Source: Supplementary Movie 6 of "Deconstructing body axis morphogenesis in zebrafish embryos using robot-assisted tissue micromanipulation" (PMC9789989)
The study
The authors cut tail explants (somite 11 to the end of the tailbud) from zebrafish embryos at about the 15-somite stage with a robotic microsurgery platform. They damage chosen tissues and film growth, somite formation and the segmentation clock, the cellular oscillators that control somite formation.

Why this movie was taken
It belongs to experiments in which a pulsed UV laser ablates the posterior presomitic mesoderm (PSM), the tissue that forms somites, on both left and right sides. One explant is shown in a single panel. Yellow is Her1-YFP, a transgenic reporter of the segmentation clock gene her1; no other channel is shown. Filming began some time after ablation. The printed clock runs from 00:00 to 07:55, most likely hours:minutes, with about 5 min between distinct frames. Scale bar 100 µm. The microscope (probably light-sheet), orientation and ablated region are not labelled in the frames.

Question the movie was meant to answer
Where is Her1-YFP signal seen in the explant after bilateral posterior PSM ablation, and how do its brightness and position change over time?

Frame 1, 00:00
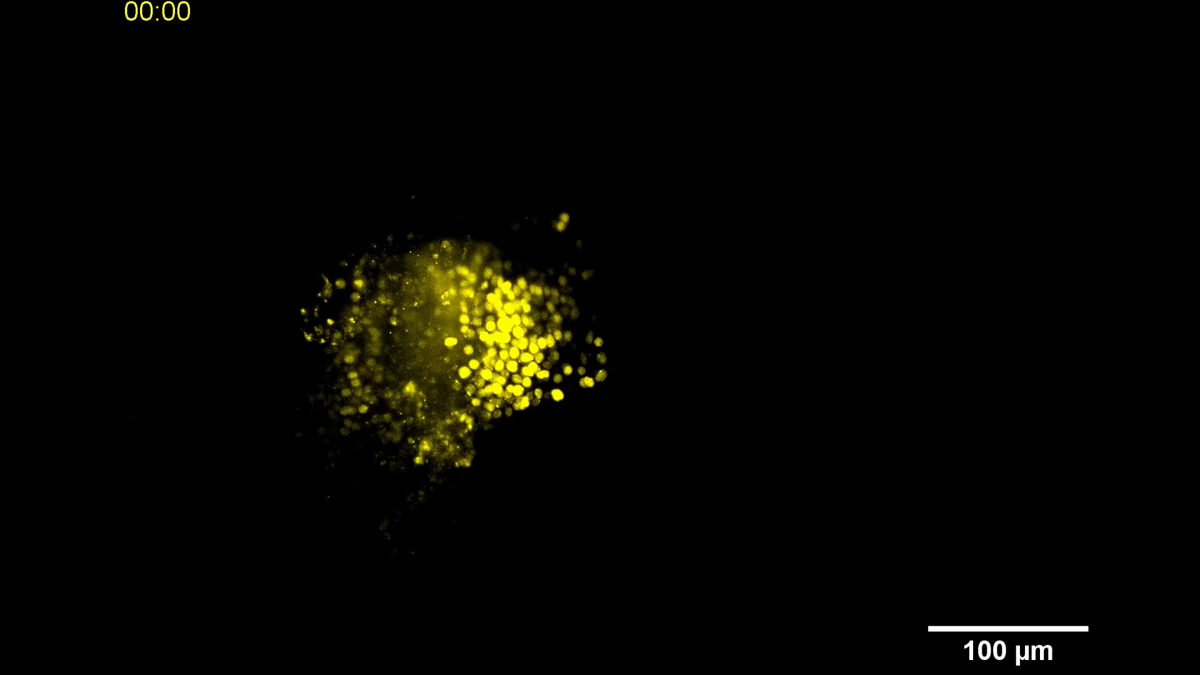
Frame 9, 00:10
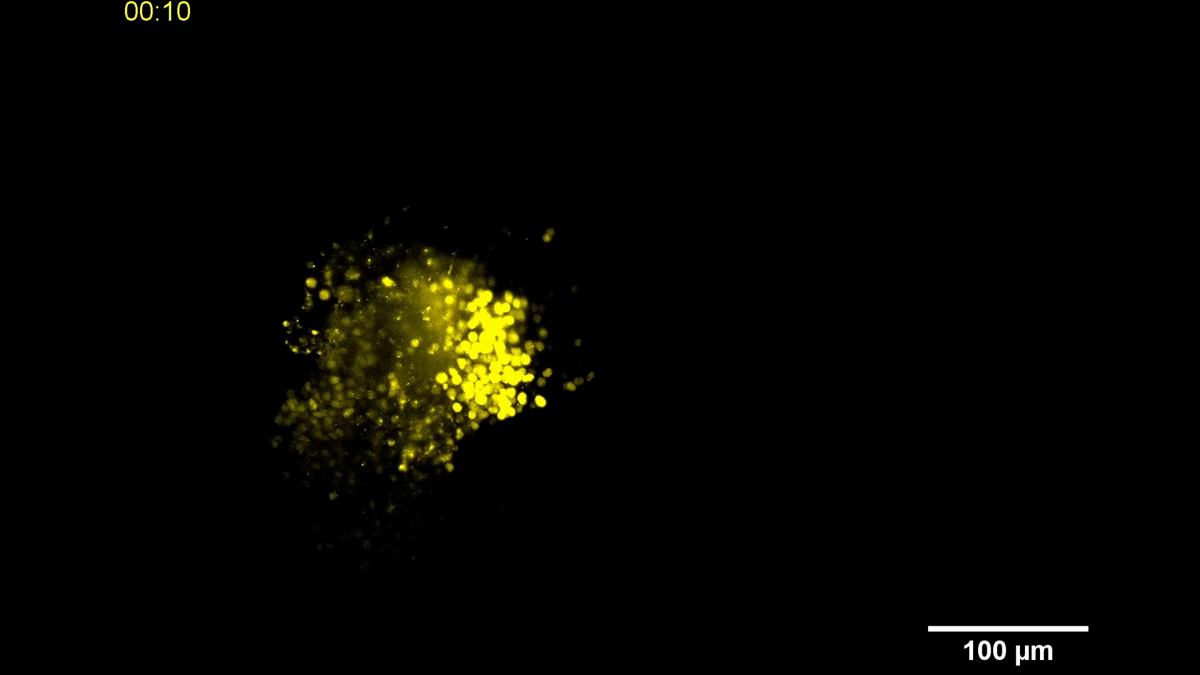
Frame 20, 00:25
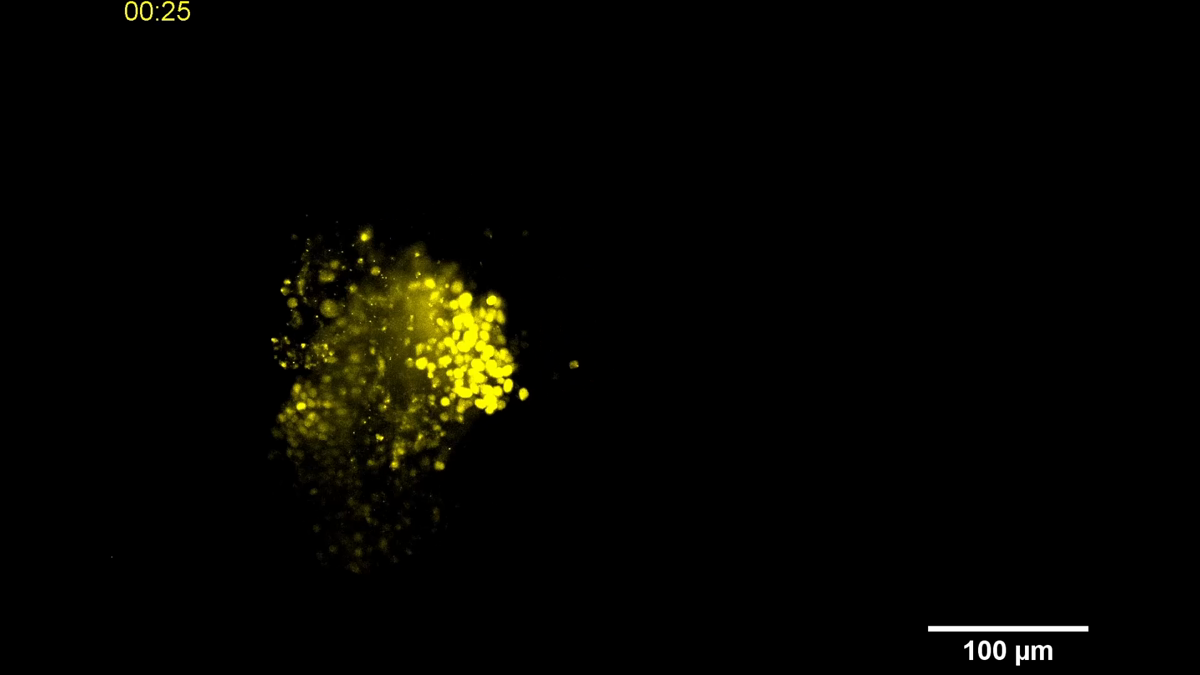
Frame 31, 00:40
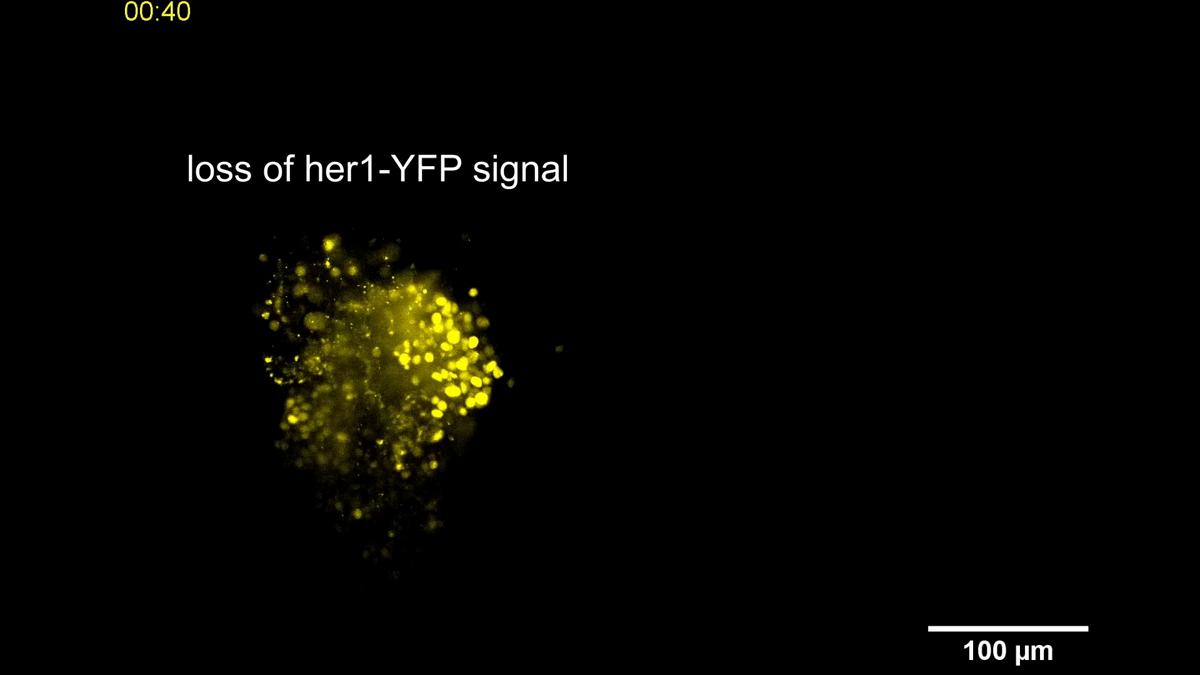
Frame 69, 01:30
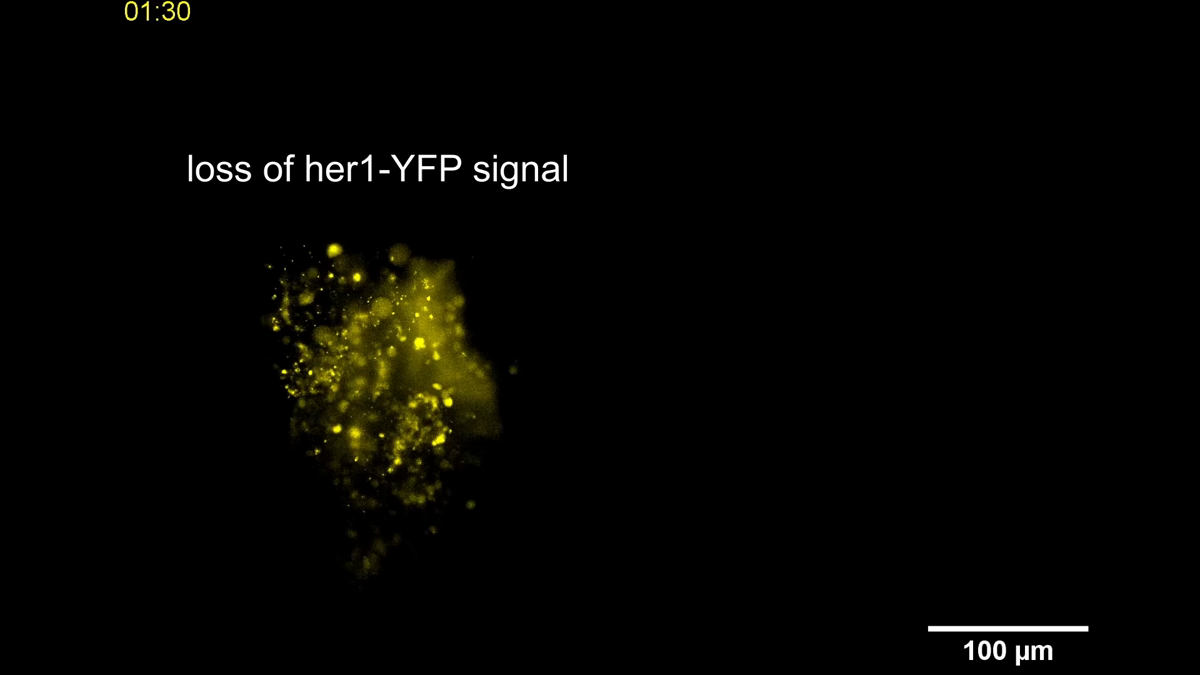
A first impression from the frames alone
Permanent, ordered Her1 loss in the trunk-side stump while the tailbud piece keeps cycling. Seen: packed stump nuclei at the display limit go dark from the anterior side toward the gap (00:10-01:30). The last bright ones lie beside the gap and ventrally, and none recovers in over six hours. Over the same period the tailbud piece pulses weakly and then strongly. From the notes: H2B-mCherry nuclei persist in the stump. Inference: the stump finishes its differentiation schedule and arrests without resupply, while tailbud cycling needs neither the ablated tissue nor contact with trunk PSM. The front crosses against the direction of a normal clock wave. Slow death of wounded cells is the main rival.

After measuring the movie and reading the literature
Clock stops, mostly head-first, beside a wound
In one fish tail explant with a laser-made gap, the leftover segment-forming cells on the trunk side lost their clock signal, mostly head-end first, and as a tissue stayed dark while the tail tip kept pulsing, much as the paper already shows when it cuts a tail in two.

The claim needs five tests. A death dye, a Tbx6 or Mesp marker and an unablated same-age Her1 movie cannot be run here. The order test gave split results, and the per-nucleus recovery test was not decisive. What follows concerns one explant.

Ablating both sides of the posterior PSM leaves trunk-side PSM and the tailbud on opposite sides of a gap. Movie 5 appears to be the nuclear channel of the same explant (equal scale bars, x-drift r=0.91, but y-drift r=-0.02). The bright Her1 nuclei sit in surviving tissue beside the gap.

The loss is real. Of 48 nuclei tracked from 10 min, 46 went dark, all by 90 min; from 15 min, 41 of 42. Stump signal drops from 128 to 28 and stays low for the remaining 6.4 printed hours, with no tissue-level return. Per nucleus, permanence is not shown: some bright spot reappeared near 16 of 46 and 12 of 41 sites, which may be debris. Bleaching is unlikely, as the tailbud keeps pulsing.

The order is only partly supported. Tracks favour anterior first: rho -0.48 to -0.75 across six settings, 70-75% of pairs concordant. Fixed-grid maps show none (rho 0.02; -0.01 and -0.09 after movement correction), with both edges dimming early. I had blamed deformation; correcting for it did not reconcile them. Two of nine gap-edge nuclei were off by 25 min, so some wound-edge loss is possible.

Most nuclei outlast their signal: H2B at shut-off was at least 70% of its start in 34 of 46 and 30 of 41 tracks, and stump/trunk H2B was steady to 90 min before sagging to 0.70-0.8.

Cause is inferred. Scheduled arrest fits best (about 65%); damage may contribute. The direction is ordinary: phase waves run tail to head, the arrest front head to tail. Tailbud independence from contact is untested here, because other tissues bridge the gap.

The source paper already has it. It says explant-A completes its oscillations and explant-P does so thereafter. Fig. 3b,d shows explant-A gone dark by 2 h and staying off while explant-P strengthens. That is the cut comparison the first reader asked for. The Movie 6 description itself reports the loss. PMC11643631 shows single PSM cells arrest autonomously. Only single-nucleus timing beside a UV gap is left as new, from one explant with contested order. I score it low.

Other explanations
1. Wound death or shutdown, at least at the gap edge: about 25% as main or joint cause. For: both edges dim early on fixed-grid maps; two of nine gap-edge tracks off by 25 min; 12 of 46 and 11 of 41 tracks lost over 30% H2B by shut-off; later H2B sag. Against: regional H2B steady to 90 min, and the anterior nuclei, farthest from the gap, go early.
2. One falling phase of a wave plus deformation: about 7%. Against: no later tissue-level peak in about 6.4 printed hours.
3. Bleaching, focus, display limit: about 3%. Saturation hides the onset; haze and tailbud signal persist.

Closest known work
Nearest, opened: PMC9789989 (source): same loss and same contrast with the posterior piece after a cut. Left as new: only UV gap instead of cut, plus single-nucleus timing from one explant, whose order is contested by my own maps.
PMC11643631 (passages opened): single zebrafish PSM cells arrest Her1-YFP autonomously with differentiation; culture, no wound.
PMC6063364 (passages opened): zebrafish tail explants segment without elongation or anterior tissue; no Her1 stump movie in passages read.
PMC4803185 and PMC10102234 (abstracts only): autonomous tailbud oscillators; Ripply/Tbx6 ends clock expression.

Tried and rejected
Raw-frame position as an order test: rejected, about 50 px (31 um) drift in 40 min. My first explanation, that deformation caused the grid-map conflict: tested, and correcting for residual motion (about 9-16 px by 60-70 min) did not remove it. Per-nucleus recovery test: not decisive because debris is counted. Tailbud-half mean hid cycles; narrower bands showed them. 'Against a normal clock wave' as an anomaly: rejected, arrest fronts run head to tail. Front speed 0.8-0.95 um/min is provisional: Methods give 3-min intervals, the printed clock 5. Printed 45-60 min tailbud intervals would become 27-36 min at 3 min per frame, near the paper's roughly 34 min; which is right is untested.

